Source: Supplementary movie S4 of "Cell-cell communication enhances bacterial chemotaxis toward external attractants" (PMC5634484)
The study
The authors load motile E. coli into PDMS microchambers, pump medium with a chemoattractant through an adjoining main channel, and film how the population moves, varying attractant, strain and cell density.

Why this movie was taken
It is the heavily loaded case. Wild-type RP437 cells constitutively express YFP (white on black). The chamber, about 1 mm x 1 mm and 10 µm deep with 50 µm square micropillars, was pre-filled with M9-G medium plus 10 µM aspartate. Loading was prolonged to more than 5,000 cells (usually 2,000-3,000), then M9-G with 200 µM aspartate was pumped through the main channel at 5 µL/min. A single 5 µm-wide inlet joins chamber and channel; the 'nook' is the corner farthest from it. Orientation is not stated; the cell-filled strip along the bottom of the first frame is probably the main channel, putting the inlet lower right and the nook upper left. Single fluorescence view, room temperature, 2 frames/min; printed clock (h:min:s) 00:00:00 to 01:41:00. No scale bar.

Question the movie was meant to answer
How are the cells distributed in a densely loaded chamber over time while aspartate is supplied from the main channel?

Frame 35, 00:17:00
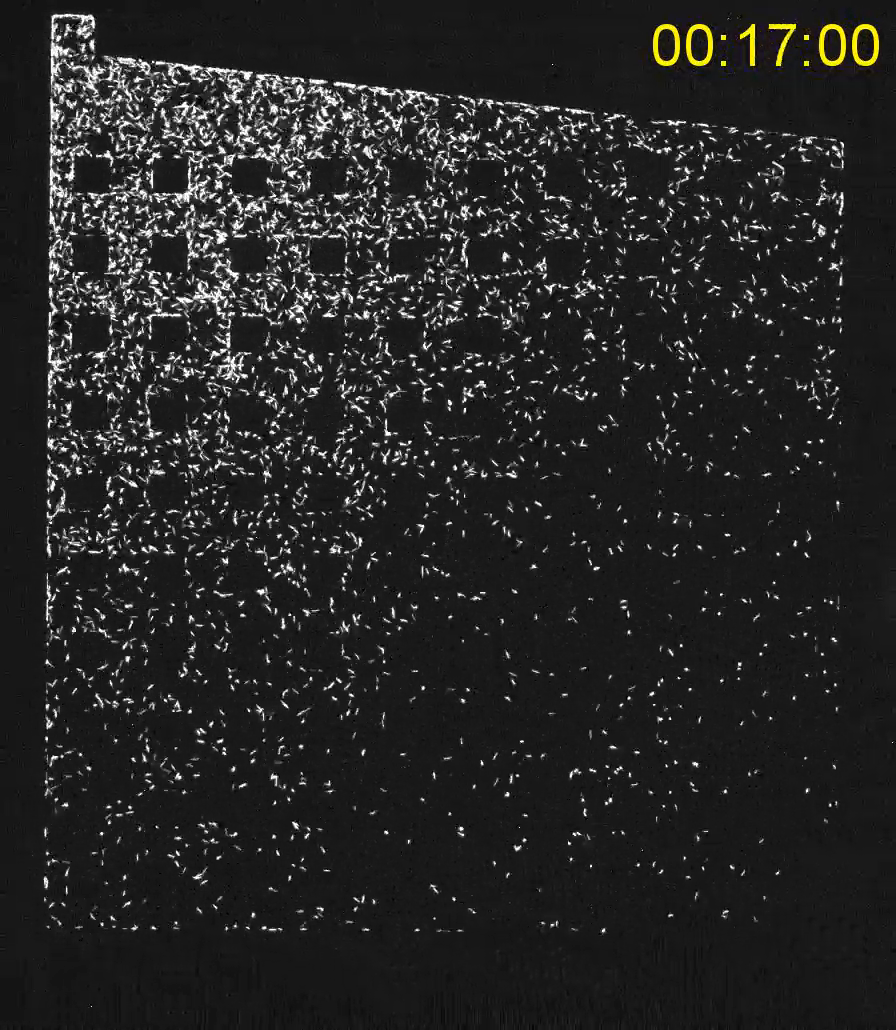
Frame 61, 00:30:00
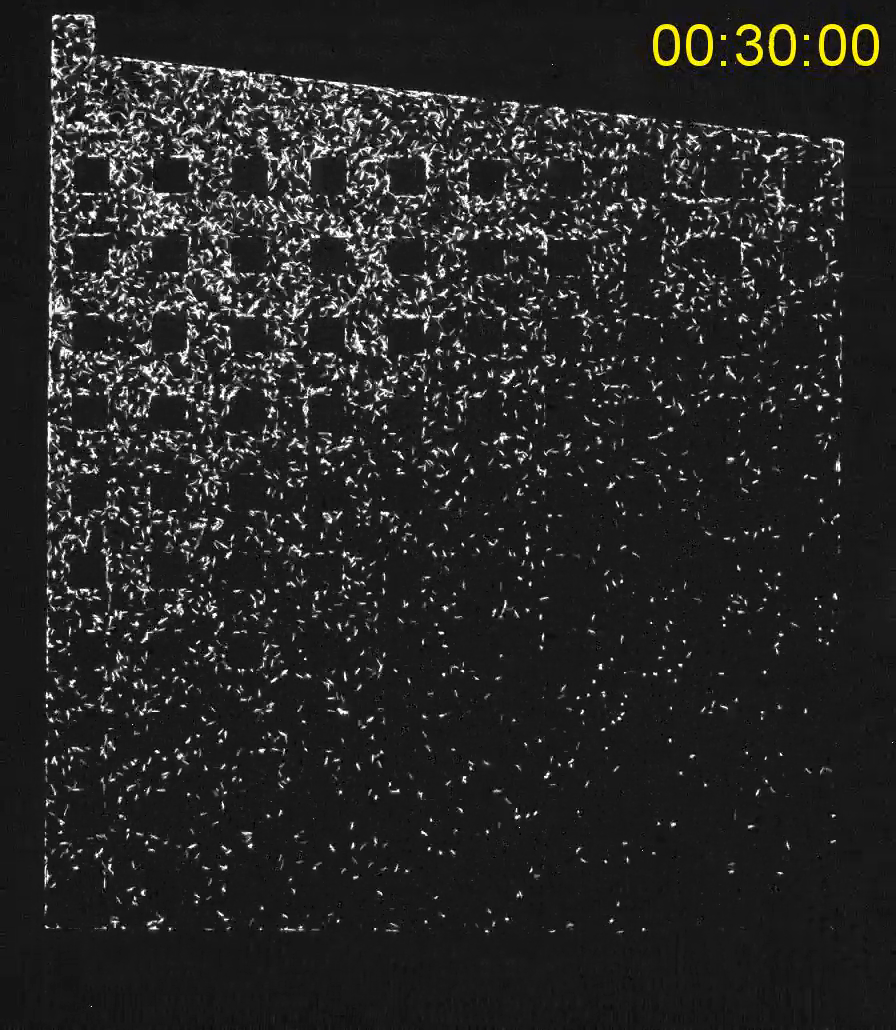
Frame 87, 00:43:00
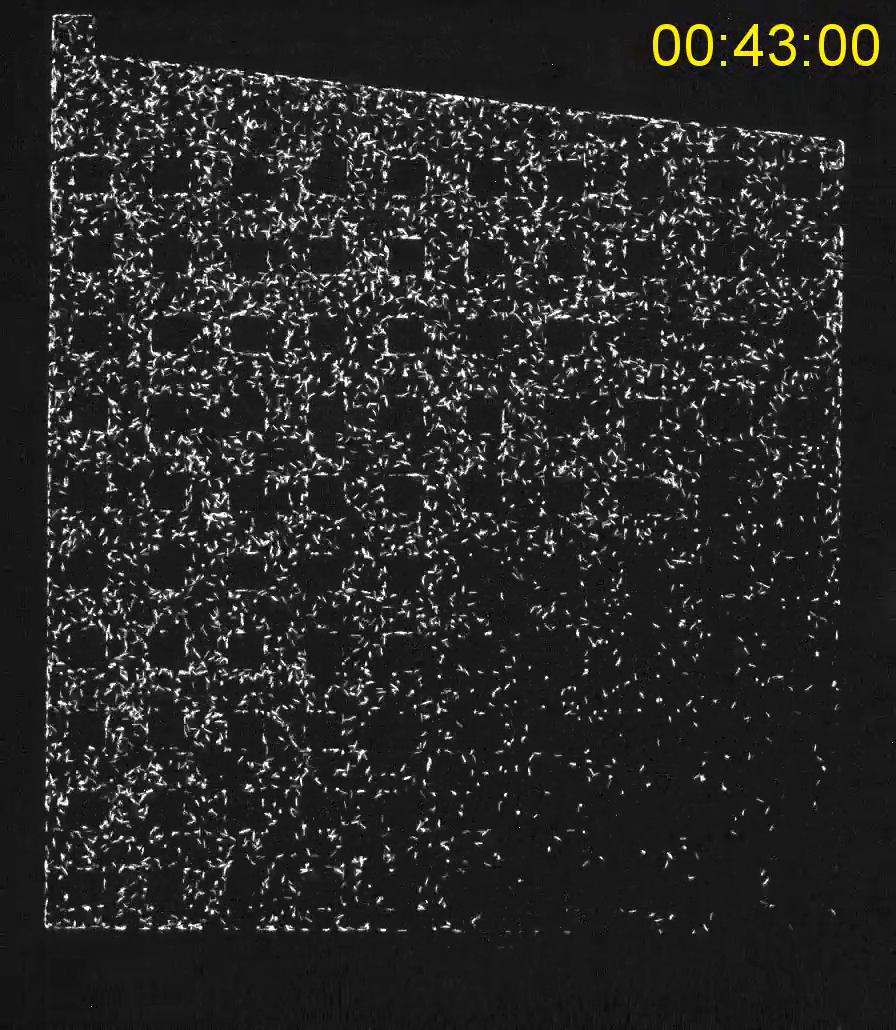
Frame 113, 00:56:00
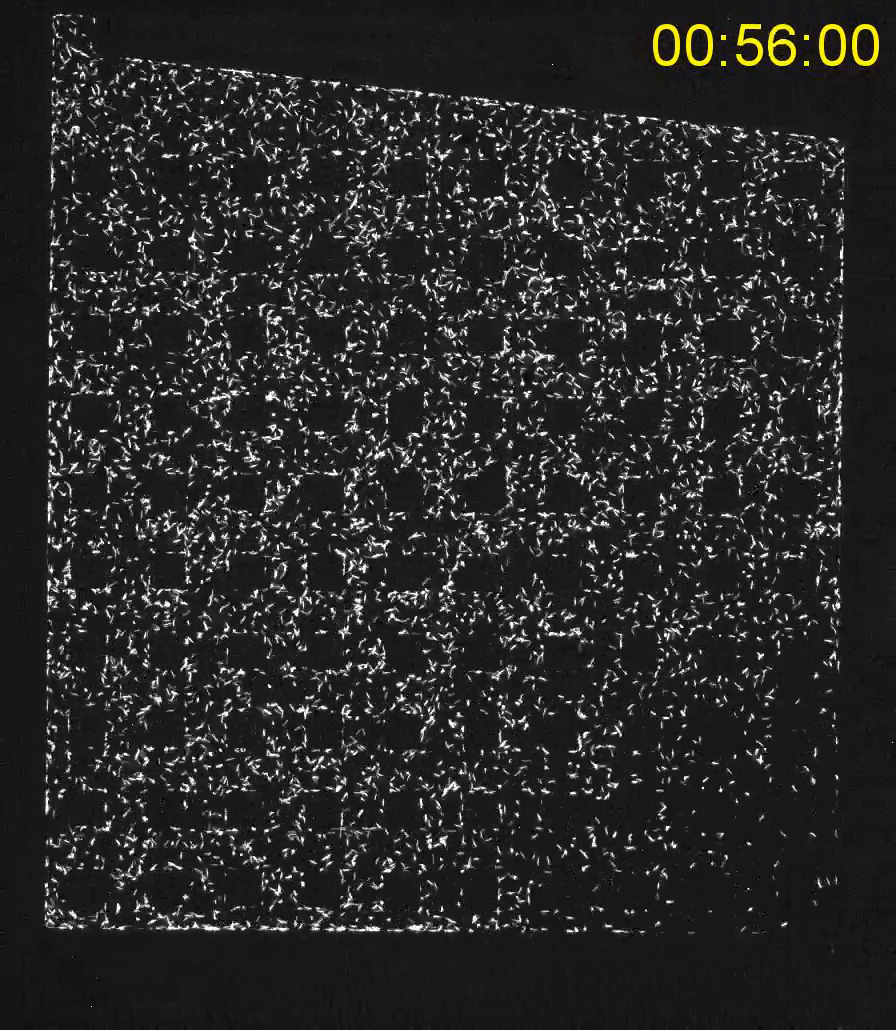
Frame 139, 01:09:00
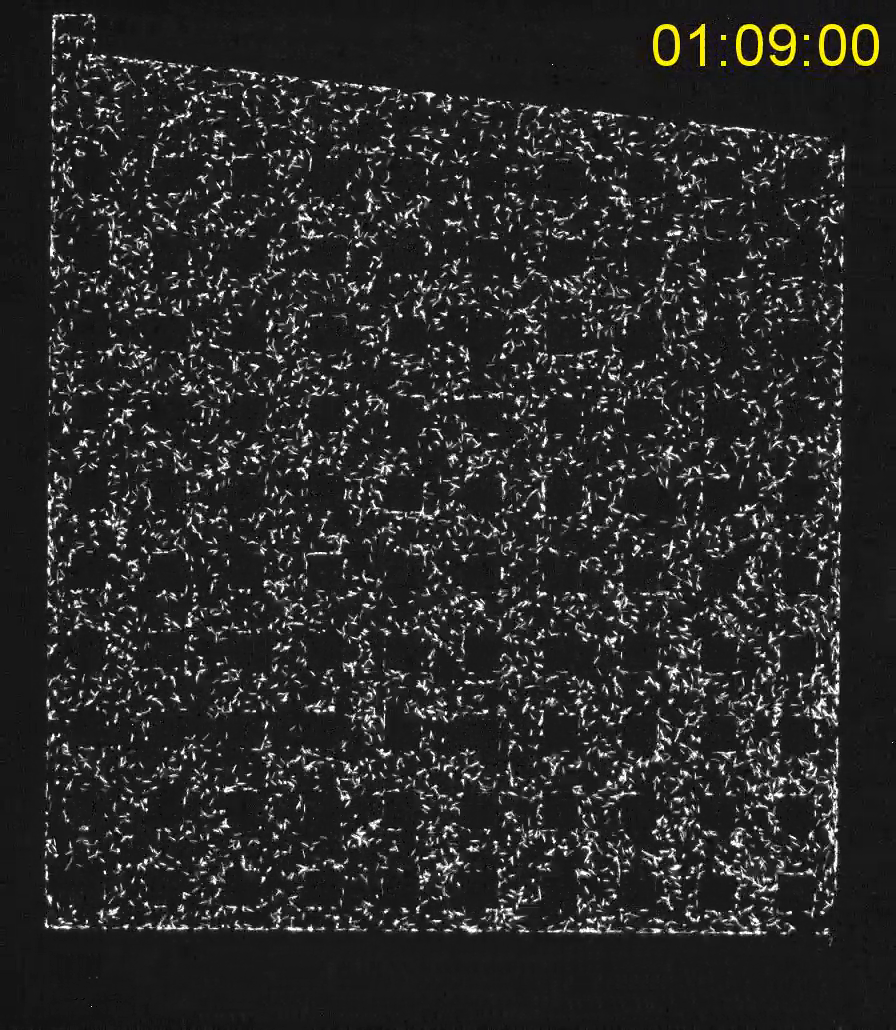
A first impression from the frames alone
The avoided core stays nearly empty, and looks emptier than before, while its outer edge closes in. Seen: scattered cells within about the last 200-300 µm around the inlet are commoner at 5-14 min than at about 37-54 min. Over that later period the outer boundary retreats toward the inlet and the rest of the chamber evens out. If the inward cue simply faded everywhere, the core should partly refill as the edge blurs. It looks more like a moving contour. Inference: a secreted attractant lost through the inlet could build up until receptors are saturated through most of the chamber. Cells would then sense the gradient only close to the inlet sink, so evenness far away and avoidance nearby could coexist. This would refine the notes' idea of a slowly fading cue. An alternative is a shrinking high-aspartate zone set by growing consumption.

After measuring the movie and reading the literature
Avoided zone shrinks inward before its centre refills
In one movie of a crowded chamber, swimming E. coli kept away from the inlet for nearly an hour; the avoided zone closed in from its outer edge while its centre stayed almost empty, and the centre then refilled within about ten minutes.

When this chamber is overfilled, the bacteria do not swim toward aspartate at the inlet. They crowd into the far nook and leave a sparse zone around the inlet. The question is how that avoidance ends. There is only one heavily loaded movie, so repetition is untested, and so is the cause.

The observation is real. Within 200 um of the inlet there were 22 cells per frame at 6 min, 4.5 at 24 min and 7-11 from 27 to 48 min. Meanwhile the half-mean contour moved in from 750 um at 24 min to 400 um at 51 min and 50 um at 60 min. The density step of the inner zone did not weaken (ln ratio 1.74 at 24 min, 2.03 at 51 min), while that of the far part fell from 1.15 to 0.11.

A moving boundary fits better than a uniformly fading bias in 9 of 9 windows from 33 to 57 min. Slow refilling is not the reason: a fade allowed to lag by diffusion predicts 50-57 core cells at 48 min, and 10.7 were seen. Against the boundary, uniform fade fits better at 18-30 and at 60 min, and the boundary overpredicts the core in 8 of 8 windows from 39 min. The first reader also needs correcting: the core emptied mostly before 24 min, and by 54 min it was back to its 6 min count.

Aspartate itself is unlikely to repel the cells. The same step draws normally loaded wild-type cells into the core, and delta-tsr cells stay almost even, though neither movie matches the heavy load.

Receptor saturation, the first reader's inference, is possible but not required. The paper's dye profiles, entering or preloaded, are steep near the inlet and flat far away. A simple simulation with log-sensing of a secreted attractant and no saturation keeps the inlet avoided while the far part evens out; moderate saturation refills the core. A very high sensitivity with saturation matches 42 min but not 24 or 60 min. Falling secretion is not excluded either. No model gave the final collapse, and models with aspartate mostly filled the inlet first.

The source paper reports the nook crowd, dispersal after 40 min, a gradient that 'diminished gradually', and late exit. Its figure shows total counts and snapshots at 10 and 85 min. Nearest is the dispersal of AI-2 aggregates by signal build-up. New here is only the outside-in order with an empty core. Heavily loaded repeats with delta-tsr, raised background attractant and fast tracking would decide the cause.

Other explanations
1. Receptor saturation through most of the chamber (first reader): about 20%. For: signal build-up disperses AI-2 aggregates (PMC5056481); with very high sensitivity plus aspartate the simulation gives 1.78/0.71/0.40 at 42 min against 1.94/0.82/0.31 seen. Against: moderate saturation also refills the core (core/mean 0.55 at 48 min; seen 0.07); dye suggests the mouth holds about half the chamber level, leaving little range for a sharp saturation boundary. The high-sensitivity run is wrong at 24 min (2.90/2.06/3.42) and at 60 min.
2. Shrinking high-aspartate zone that repels: about 5%. Against: the same step draws cells into the core in S2 and does not clear it in S3.
3. Aspartate's inward pull near the inlet relaxing with time, as contributor: about 15%. For: dye gradients relax. Against: eight two-attractant runs failed.
4. Falling secretion or changed cell state: about 10%. A decaying-secretion log-sensing run also kept inner contrast (1.90 to 1.55). So uniform fading of bias is rejected, uniform fading of signal level is not.
5. Diffusion lag after a uniform fade: under 3%. Counting, immobile-cell or one-wall artefact: under 3%.

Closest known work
PMC5056481 (opened at passages), nearest: E. coli aggregates disperse because accumulated AI-2 background disables gradient sensing. Same: loss of self-attraction as signal builds up. Differs: no leak, no avoided zone, no outside-in order; the source paper argues its signal is not AI-2 alone.
PMC5634484 (source, opened): same movie; nook crowd, gradual dispersal, late exit, but not the order in space.
PMC3789734 (opened at passages): simulated cells gather in corners and a side box through secreted attractant. Differs: no leak-centred zone in the passages read.
PMC7066204 (abstract only): receptor saturation as a general principle.
Left as new: the outside-in order with a persistently empty core, in one movie.

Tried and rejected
The first ring areas were wrong because the pillar mask removed the sparse corner; redone with 100 pillars found. Uniform fade of bias was rejected both as steady profiles (three shapes) and dynamically with D=200 and 400 um2/s. A single fixed-slope boundary is only a description: it fails at 18-30 and 60 min and overpredicts the core. Moderate saturation and eight two-attractant runs did not reproduce the sequence; parameters were rough and unfitted, so this is weak evidence. An inward-travelling crest at 57-66 min was not kept as a claim because the densest ring does not move monotonically. Tracking single cells is impossible at 30 s per frame. Dense nook and inlet counts are undercounts from merged cells. Three unrelated literature searches gave nothing closer.

